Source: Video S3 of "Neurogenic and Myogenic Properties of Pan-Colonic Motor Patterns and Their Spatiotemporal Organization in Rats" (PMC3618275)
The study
The authors remove the entire colon from adult male Sprague-Dawley rats, flush it, and keep it in warm (37°C), gassed Krebs solution. They film it from above and turn changes in its width into maps of position against time. They study its movements with and without drugs that act on nerves.

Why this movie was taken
It is part of the basic description of movements in the fluid-filled colon; no drug is mentioned for this recording. The colon and its inflow and outflow tubes are filled with PBS, with a starting internal pressure of 5 cm H2O. Both ends are fixed to tubes, with the outflow open to a fluid column. There is no fluorescent marker: the pale band on black is the colon itself. A 7.5 cm section is shown; the proximal 1.5 cm and distal 1.5 cm are out of view. Which side is proximal is not stated. It plays in real time; no clock or scale bar is printed, and many frames are repeats (about 332 of 1001 are distinct).

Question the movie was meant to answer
Where and when does the width of the colon change, and do any changes travel along it, and in which direction?

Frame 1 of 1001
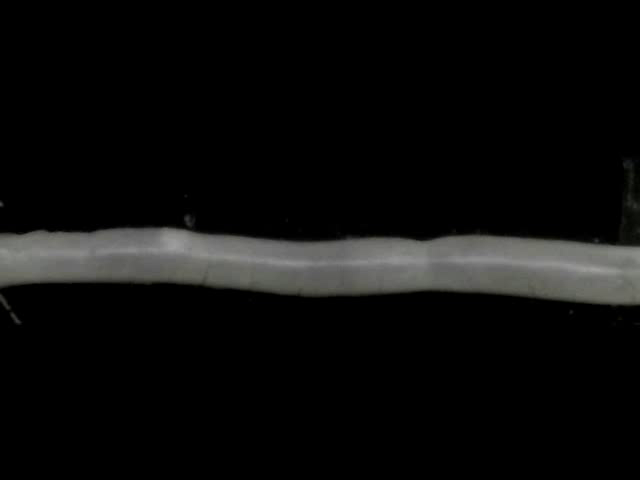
The rat colon here is a muscular tube kept alive outside the body, so whatever it does next comes from its own wall, without brain or spinal cord. Its circular muscle narrows the lumen and its longitudinal muscle shortens the tube. From other work, interstitial cells of Cajal pace the electrically coupled muscle, while enteric neurons between the layers sense stretch and can excite muscle on one side of a stimulus and relax it on the other, driving contents along. Fluid at 5 cm H2O supplies that stretch, and with no drug mentioned, both the muscle's own rhythm and nerve-driven contractions should be available. The recording asks where circular muscle shortens, and whether that shortening travels and which way.

At this moment the colon is filled and mostly open: its width is nearly even along the visible section, and no ring of muscle is closing the lumen. Shallow waists, one in the half away from the close-up and slight notches near the opposite end, are probably weak circular contraction or resting tone, though fixed bends could look similar. The gentle curves are the tube's lie rather than contraction. One frame cannot show whether any waist is moving, and the proximal end is not identified.

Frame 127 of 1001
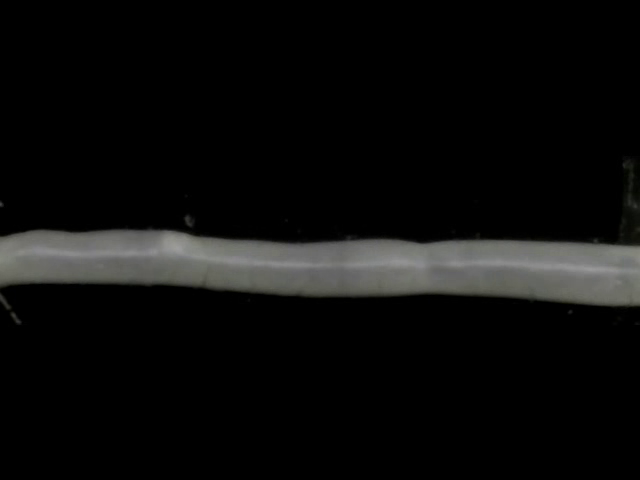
The colon stays relaxed and filled, with only weak, local activity in its circular muscle. Near the end beyond the sharp bend, shallow notches in the wall form and fade, and one faint ripple can just be followed. It starts about 4 mm in from the outermost visible wall, if the view spans the stated 7.5 cm, and appears to spread both ways: outward to the edge of the view and inward for about 5 mm. Brief, sequential shortening of small groups of circular muscle fibres would do this without displacing much fluid. Pacing by interstitial cells of Cajal is a reasonable guess: in this preparation, low-amplitude ripples that often change direction persist when nerves are blocked (PMC11101669).

The waist past mid-length neither deepens nor moves, so it is better read as steady tone or a fixed feature than as a phasic contraction. Beside it, the wall shifts sideways and straightens while keeping nearly the same width, which suggests the tube is being repositioned by pull or pressure from elsewhere. No strong propulsive contraction has begun.

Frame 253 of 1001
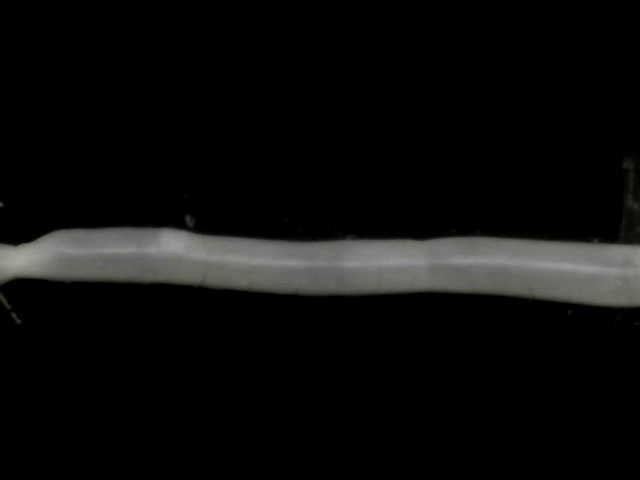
A strong contraction of the circular muscle has now begun at the end of the visible section beyond the sharp bend. It grows from a shallow indentation into a deep ring that narrows the tube to roughly two-thirds of its former width, deepening most in the later part of the interval. The wall there turns paler, as expected when shortened muscle thickens and fluid is squeezed out from beneath it. Such coordinated shortening goes well beyond the earlier notches and probably reflects excitatory enteric neurons recruiting many muscle fibres together, although a purely muscular origin cannot be excluded.

The ring's leading shoulder has moved toward mid-length, while the wall on its outer side stays narrow, so nothing has yet relaxed behind it. This suggests early travel of the front inward from that end, but the displacement is still short. The colon ahead stays open without clear distension, so displaced fluid may be spreading along it or leaving out of view. The mid-length waist is marginally shallower now, favouring changeable tone over a fixed feature.

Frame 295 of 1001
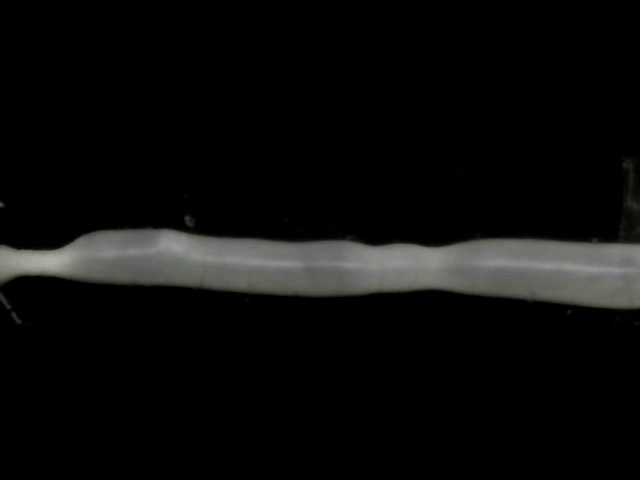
The circular muscle at the end beyond the sharp bend now recruits its neighbours, turning the ring into a longer contracted segment. The ring deepens early in the interval, then holds at about half the resting width while its leading shoulder advances steadily toward mid-length by roughly 70-80% of a tube diameter. The rear edge hardly moves: contraction is spreading inward while muscle at its start stays shortened. Sustained excitatory nerve drive would explain this, with spread through coupled muscle an alternative.

A second, weaker contraction develops at the mid-length waist, which deepens again as a shallow notch forms beside it, on the side facing the first ring. Open colon separates the two sites, so the first ring has not travelled there. Displaced fluid may have triggered a local stretch response, though the wall between shows little distension; independent pacing is equally possible.

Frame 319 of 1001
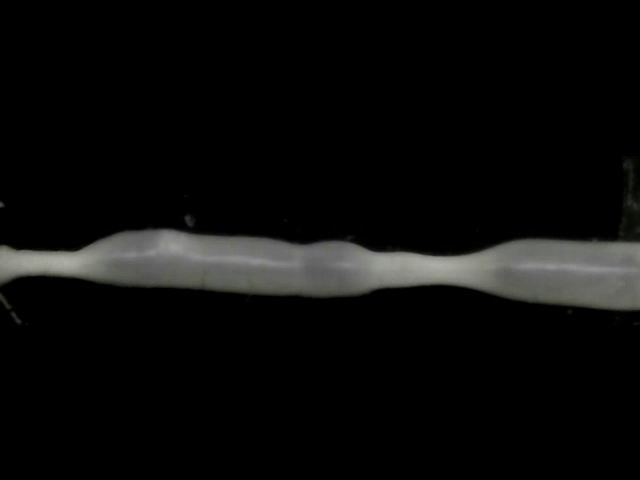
The circular muscle past mid-length has turned its weak waist into a second strong contraction. The narrowing deepens steadily, from about three-quarters to under half the neighbouring width, and absorbs the small notch beside it into one long, paler segment. Its edge facing the first ring stays in place and steepens, while the opposite shoulder spreads away from that ring and the narrowest point barely shifts. More muscle is therefore being recruited on one side, with little clear travel of the ring itself.

The first contraction persists and its shoulder keeps advancing inward, so both sites now shorten together with open colon between them. That wall widens by at most about 5% despite being flanked by two constrictions, so much of the fluid probably still escapes through incompletely closed lumens. This favours two separately activated sites over one travelling ring. Shared enteric drive could link them, but stretch reflexes or independent muscle pacing remain possible, and the spread cannot yet be called oral or anal.

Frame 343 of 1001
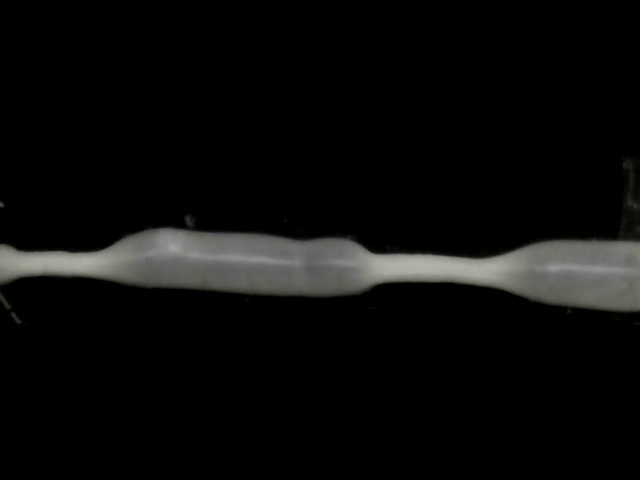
The circular muscle past mid-length is now shortening as one long band. The part nearest the first contraction tightens to match the narrowest region, leaving an almost uniform, pale tube at a little under half the width of the open colon beyond. Its far shoulder keeps advancing away from the first contraction, by about half a tube diameter, while its near edge stays put. Newly recruited muscle therefore joins at the front before muscle at the back relaxes.

The first contraction does the same, its shoulder advancing in the same direction by nearly as much. This shared direction suggests a polarity common to both sites, as ascending-excitation and descending-inhibition circuits could impose, though waves through coupled muscle could also do so. The open colon between them shortens and begins to distend, widening by 5-7% in this interval, so fluid is being trapped there faster than it leaks away. Neither ring has visibly released at its rear. In the same kind of preparation, long-distance contractions start in the proximal colon and run anally (PMC11101669), so this direction is probably anal, though nothing in this recording marks the proximal end.

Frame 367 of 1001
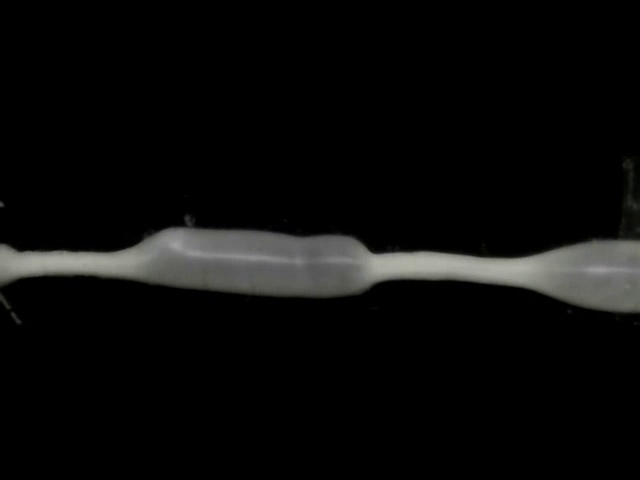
The circular muscle keeps contracting in sequence along the colon, in the same direction at both sites. The second contraction's far shoulder advances smoothly by about half a resting tube diameter, turning wide, translucent wall into narrow, pale wall. The narrow part holds close to 40% of the open width, so already activated muscle stays shortened while fresh muscle joins at the front. The first contraction's shoulder advances the same way, somewhat less far. The steady pace suggests ordered recruitment, probably by enteric excitation, though spread through coupled muscle would look alike.

The second contraction's near edge still has not relaxed, so the advancing first front is shortening the open chamber between them and distending it. The chamber widens by another 6-8% along its length, to nearly a fifth above its resting width, and its wall darkens as it thins over the fluid. The open colon beyond the second contraction is stretched by a similar amount. Fluid is thus accumulating in both places, although the two narrowings probably still leak. Travel is now clear at the fronts, but not at the rear edges.

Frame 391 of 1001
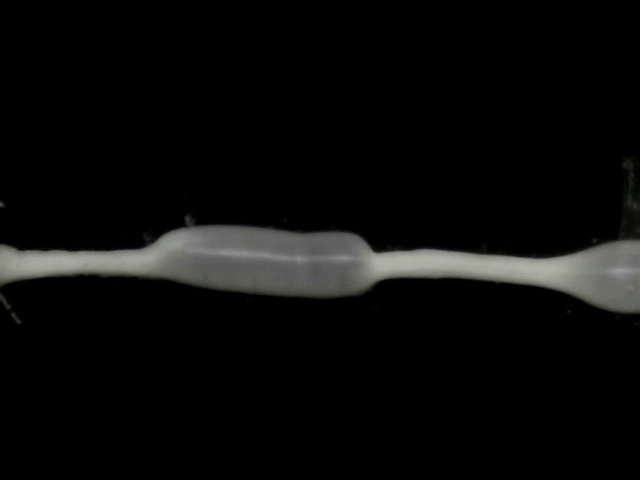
The circular muscle keeps recruiting fresh fibres at both fronts in the same direction, at about the pace of the last interval. The second contraction's far shoulder advances smoothly by about half a resting diameter, roughly 3.5 mm if the view spans the stated 7.5 cm. Its rear edge still holds, so the contracted band lengthens by about a fifth rather than moving as a compact ring. Muscle recruited earlier stays shortened at nearly the same width, so activation outlasts the front's passage; sustained enteric excitation is a likely cause, but slow muscle relaxation could contribute.

The first contraction's front advances somewhat less, shortening the chamber between the two by about 6%. The chamber keeps distending, by about 5% in its middle and somewhat more at its blunter far end, and is now about a quarter wider than at rest. Wall this stretched shows that trapped fluid is pressing on it, even if some still leaks through the narrowed lumens. The colon ahead of the second front, already stretched to about a fifth above rest, gains little more, as expected if displaced fluid can leave toward the unseen end.

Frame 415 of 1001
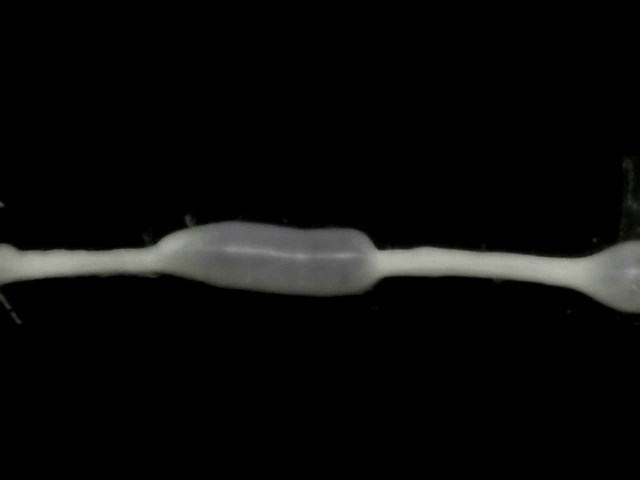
The circular muscle ahead of the second contraction keeps being recruited in the same direction, but more slowly. Its far shoulder advances by about a third of a resting diameter, roughly 2 mm on the earlier scale assumption and about two-thirds of the last interval's distance. The taper steepens as wide, translucent wall becomes narrow and pale, so the muscle there is passing from partial to full shortening. The rear edge essentially holds, so the band lengthens again without relaxing behind.

The first contraction also slows: its fully narrowed part moves only about a millimetre, but the chamber wall just ahead narrows and pales into a longer taper. Muscle there is probably only partly activated, or shortening more slowly against the enclosed fluid. The rest of the chamber widens only slightly more and stays about a quarter to 30% wider than at rest, so the fluid load on both fronts is near its greatest so far. Leakage past the narrowings remains likely. Continued advance at both sites fits a shared polarity, but cannot separate enteric excitation from spread through coupled muscle.

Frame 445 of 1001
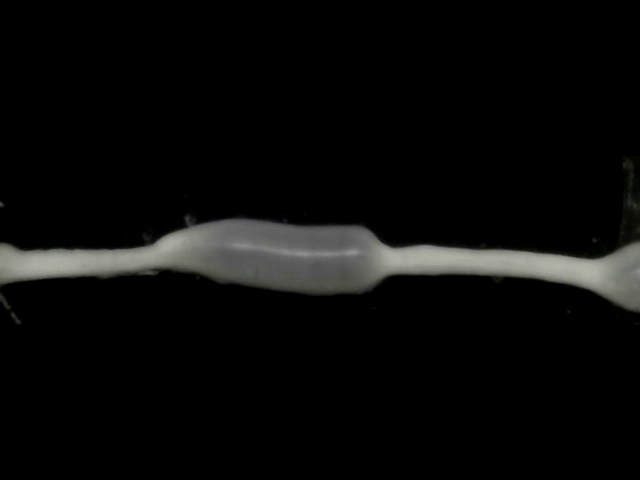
The second contraction is beginning to release at its rear while its front still recruits circular muscle. The edge facing the chamber, which had held until now, gives way smoothly into a funnel and shifts forward by about 15% of a resting diameter, while a small bump on the contracted wall just beyond stays put. Narrowed wall is therefore reopening rather than the tube sliding. Its far shoulder advances by about a quarter of a diameter, clearly more slowly than before, so front and rear now move the same way and the contraction is starting to travel.

At the chamber's other end, the narrow part of the first contraction barely moves, but the pale taper ahead of it lengthens a little. The chamber's slight dip also fills out, so fluid is probably pressed into the yielding funnel. Waning excitation, inhibitory nerve input or simple stretching by fluid could each explain this release; width alone cannot separate them.

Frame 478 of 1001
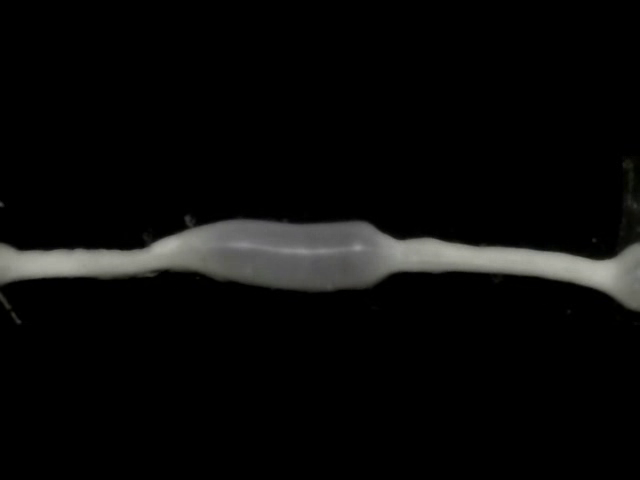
The second contraction is now travelling: its circular muscle lets go at the rear while fresh muscle still shortens at the front. The neck facing the chamber opens steadily by roughly 15%, its funnel lengthens forward, and the small bump just beyond swells by a similar amount without moving. The wall further ahead keeps its width, so relaxation is graded, starting in the muscle nearest the chamber. The far shoulder advances by about a fifth of a resting diameter, more slowly than before. Front and rear now move similar distances, so the band no longer clearly lengthens.

The first contraction stays tight and its pale taper encroaches only slightly on the chamber. The chamber does not widen, so fluid is probably entering the yielding neck. Waning excitation of the earliest-recruited muscle is a likely cause, perhaps helped by fluid pressure or inhibitory nerves; width cannot separate these. The shared direction is probably anal, as argued earlier, but this recording alone does not show it.

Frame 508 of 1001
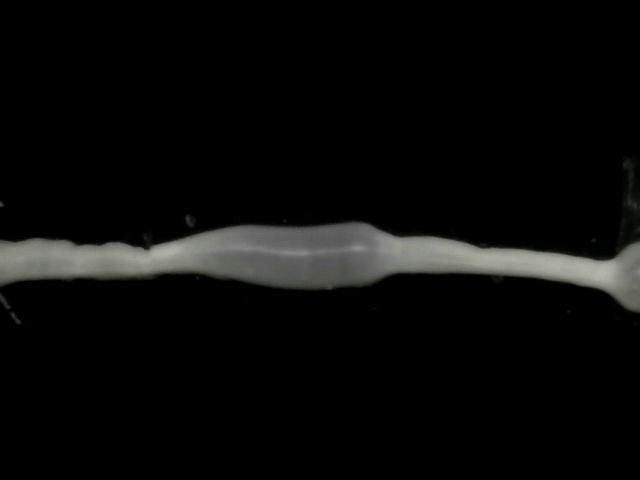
The first contraction is now letting go. Circular muscle along most of its length, more than a centimetre on the earlier scale assumption, starts to relax almost together late in the interval, instead of releasing from rear to front as the second contraction does. The outer part widens by 30-40% and a pouch nearer the chamber by about 20%, with a notch that opens less between them; only the neck at the chamber stays tight. A darker patch appears where the wall thins over returning fluid. So nearly simultaneous a release suggests that a shared drive is switched off, though inhibitory nerve input or refilling under pressure could contribute.

The chamber loses about 15% of its estimated volume, assuming a round cross-section, and slims by about 12% near the first neck and 4-5% at its far end. The reopening first segment gains over half that volume and the second contraction's loosening band much less, so most of the fluid is probably leaking back through the first neck. The second contraction's far shoulder no longer advances, so recruitment there has stalled.

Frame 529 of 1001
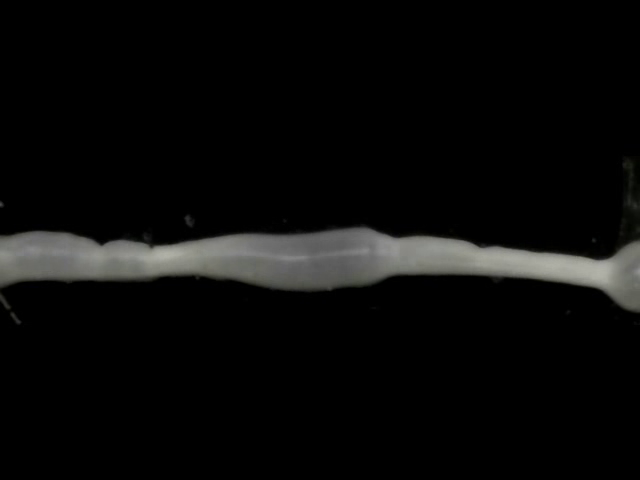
The first contraction keeps relaxing over its older length while muscle at its front still shortens. The outer end reopens smoothly by nearly another third in width and its wall becomes more translucent, and the smaller pouch beside it widens by about a quarter. A sharp notch persists between them, so a narrow band of muscle probably stays active, or relaxes later than its neighbours. The neck beside the chamber remains tight.

Ahead of that neck, the chamber wall narrows by about 15% and pales, while the chamber's far end loses about a tenth. The chamber's estimated loss of volume is nearly matched by the gain of the reopened first segment, and the visible colon as a whole loses none. Fluid is therefore probably flowing back through the first neck, with a little entering the slightly loosened second band. The slimming of the whole chamber fits this backflow, and the extra narrowing near the front, to below that wall's resting width, fits muscle still being recruited in the established direction. The second contraction's front is essentially stationary.

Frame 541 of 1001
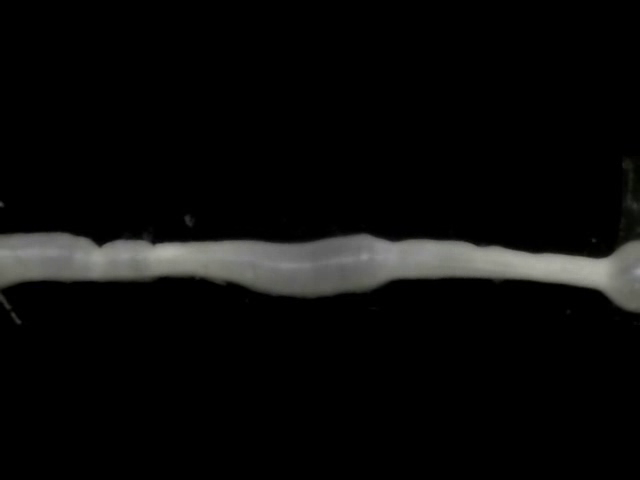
The first contraction keeps advancing into the chamber: circular muscle just ahead of its neck shortens further, turning the tapered wall into a longer, paler and almost uniformly narrow band. The narrowing is graded. The chamber loses roughly 7% of its width near this front and about 3-4% toward its far end. The small loss everywhere fits fluid still leaving the chamber. Near the front, however, the wall is now about 15% narrower than at rest, which loss of fluid alone would not easily produce, so muscle there is probably being recruited actively.

The chamber also bows sideways, quickly at first and then more slowly, by about a tenth of its width. Both edges move together, so this is mostly displacement. Circular shortening may be lengthening the narrowed segments and buckling the tube, though uneven longitudinal muscle tension could do the same.

Behind the front, reopening has paused. The outer bulge stops widening and may narrow slightly, and its notch persists, so continued refilling there is not evident. The second contraction's front remains stalled.

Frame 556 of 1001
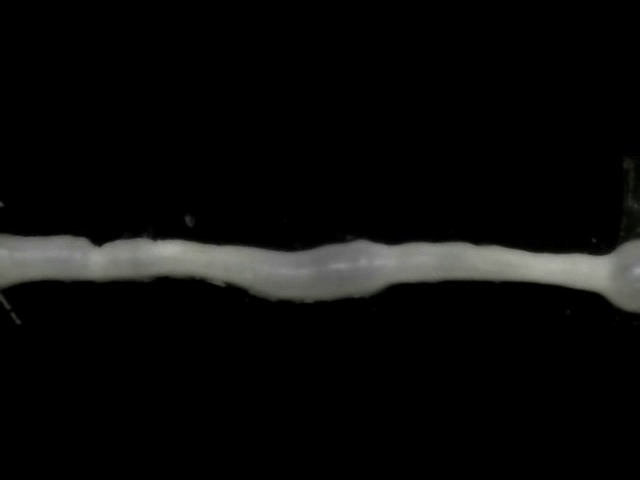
Circular muscle is still tightening ahead of the first contraction, and the chamber's fluid is shifting toward the second. The chamber's middle narrows by roughly 7%, while its far end holds or widens slightly, so its widest part now lies nearer the second contraction. This again favours local recruitment over a general fall in pressure.

Behind this front, the neck is starting to yield: the small step between it and the pouch smooths out as the wall there reopens slightly. Relaxation is therefore following in the established direction. The outer bulge, however, narrows by about a tenth, so reopening there has reversed. Its muscle may be shortening again, or fluid may be draining toward the unseen end or into the yielding neck.

The second contraction's band loosens a little along its length while its far shoulder stays put, consistent with waning excitation or fluid entering under pressure. The chamber continues to bow sideways, but this is displacement, not widening.

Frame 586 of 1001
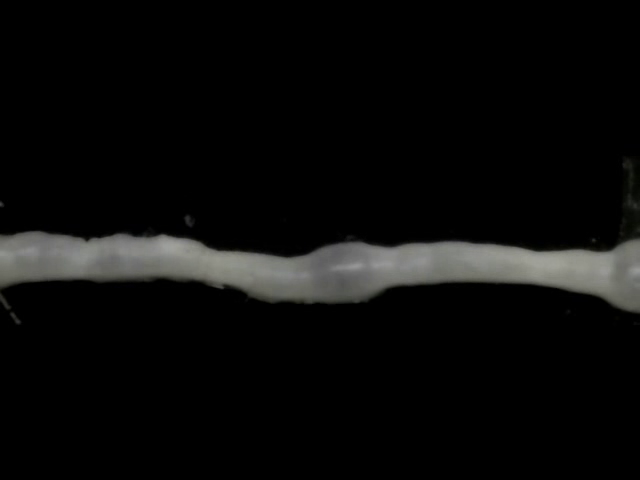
The first contraction is travelling again: circular muscle shortens in sequence along the chamber while earlier-recruited muscle behind it relaxes. The chamber's near half narrows steadily by roughly a tenth and pales into the contracted band. Its far end rounds out by 5-10%, leaving a shorter, more translucent pocket beside the second contraction. Opposite changes within one chamber fit advancing recruitment that pushes fluid ahead, rather than a general fall in pressure.

Behind the front, the pouch and old neck reopen by 10-15%, and the notch between pouch and outer bulge becomes shallower, so the muscle that held out there is loosening. The outer bulge also rewidens, making its earlier narrowing a temporary fluctuation. The visible colon as a whole is now gaining volume, so fluid is probably starting to return from outside the view.

The second contraction loosens along its length, even just inside its stationary far shoulder, where it widens by roughly 20%. It is therefore fading in place rather than travelling on. Waning excitation, inhibitory input or refilling fluid could contribute.

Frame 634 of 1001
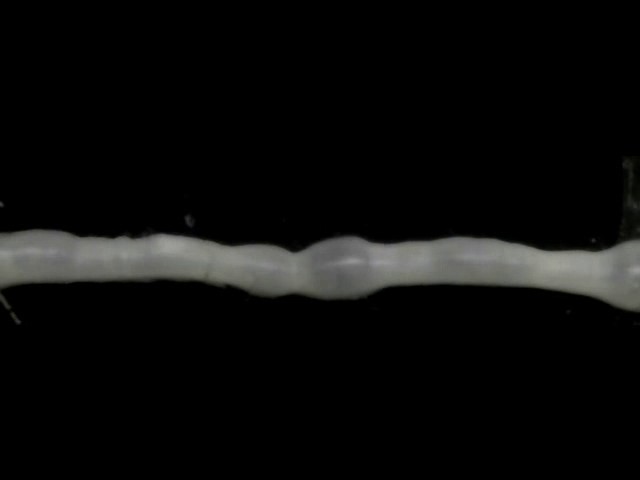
The first contraction is shrinking to a narrow ring at its front as the circular muscle behind lets go. A translucent pouch opens steadily in the formerly pale, uniform band, widening by about 10-15%. Muscle at its border with the fluid pocket tightens by about 5% and creeps less than a millimetre in the established direction, on the earlier scale assumption. Opposite changes side by side point to local muscle control. The visible colon gains volume overall, so fluid refilling from outside the view probably helps to open the pouch; in this preparation, fluid flows back into the colon after a long-distance contraction (PMC11101669). The pocket itself barely widens.

The second contraction relaxes similarly: its middle reopens by about 20%, leaving the tightest, palest muscle just short of its stationary far shoulder.

Further back, the outer bulge widens by about a tenth, but the older pouch beside it narrows slightly and develops fine notches, probably weak local contractions. The notch between them sharpens again before smoothing, so the muscle there relaxes only intermittently.

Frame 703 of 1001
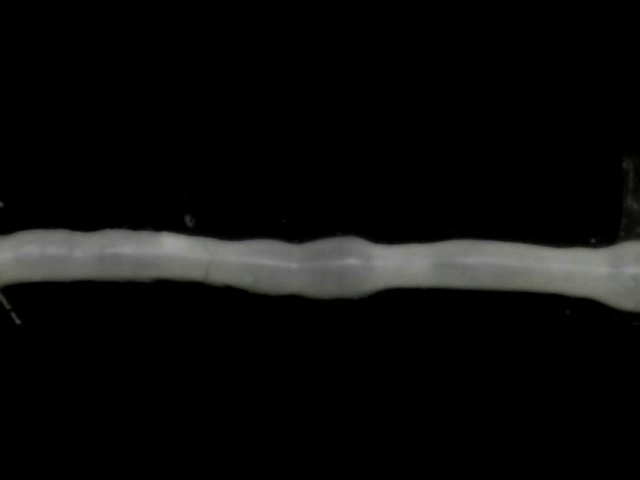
Both large contractions are now dying away as their circular muscle relaxes, and neither travels further. The first contraction's ring gives way gradually where it stands, widening by about a quarter, so pouch and fluid pocket merge into one lumen. The pocket barely changes width, as expected if fluid spreads through the opening ring instead of being driven ahead. The second contraction's last tight muscle, just short of its far shoulder, reopens by 10-20% and turns more translucent. Only its neck beside the pocket stays pale and nearly as narrow, so relaxation is patchy. Waning excitation is the simplest explanation, with inhibitory nerves and returning fluid possibly helping.

Further back, the older pouch widens by about 15% and its fine notches blend into broader, shallow undulations. One of these dips now travels: it leaves the site of the old notch and moves steadily outward over about 8 mm, ending as a slight narrowing of the outermost visible wall. Weaker dips on the inner side shift toward mid-length, and a new dip then appears close to the old notch. These are probably low-amplitude ripples passing from one patch of muscle to the next, with no sign that they recruit a large contraction.

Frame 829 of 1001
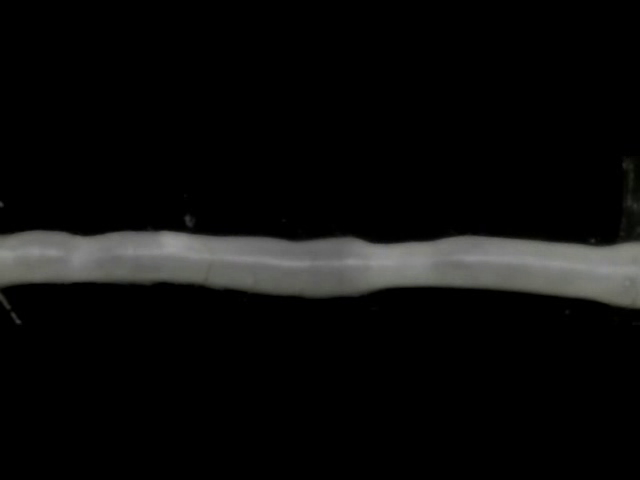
The second contraction is now almost gone, as its circular muscle relaxes in place without travelling further. The band widens slowly by roughly 10%, with a similar gain near the stationary far shoulder. There the abrupt step flattens into a gentle taper, while the open colon just beyond slims by a little under a tenth. Fluid is probably moving back into the reopening segment and evening out the width, although mild new tone beyond the shoulder is possible.

The neck beside the pocket hardly changes, so its muscle keeps its tone while both neighbours are open. It lies near the waist present before the contractions, so it may be returning to that resting tone. The first contraction's old ring and pocket even out into one lumen.

At the opposite end, a weak ripple of circular muscle starts about 1 cm in from the outermost visible wall and splits. One dip travels outward to the edge of the view; the other travels inward for about 8 mm and gets there sooner. A second ripple has just sharpened at the same site, beside a paler patch, about 110 frames after the first. A repeating origin with spread both ways fits pacing by interstitial cells of Cajal, though nerves are not tested here, and neither ripple recruits a large contraction.

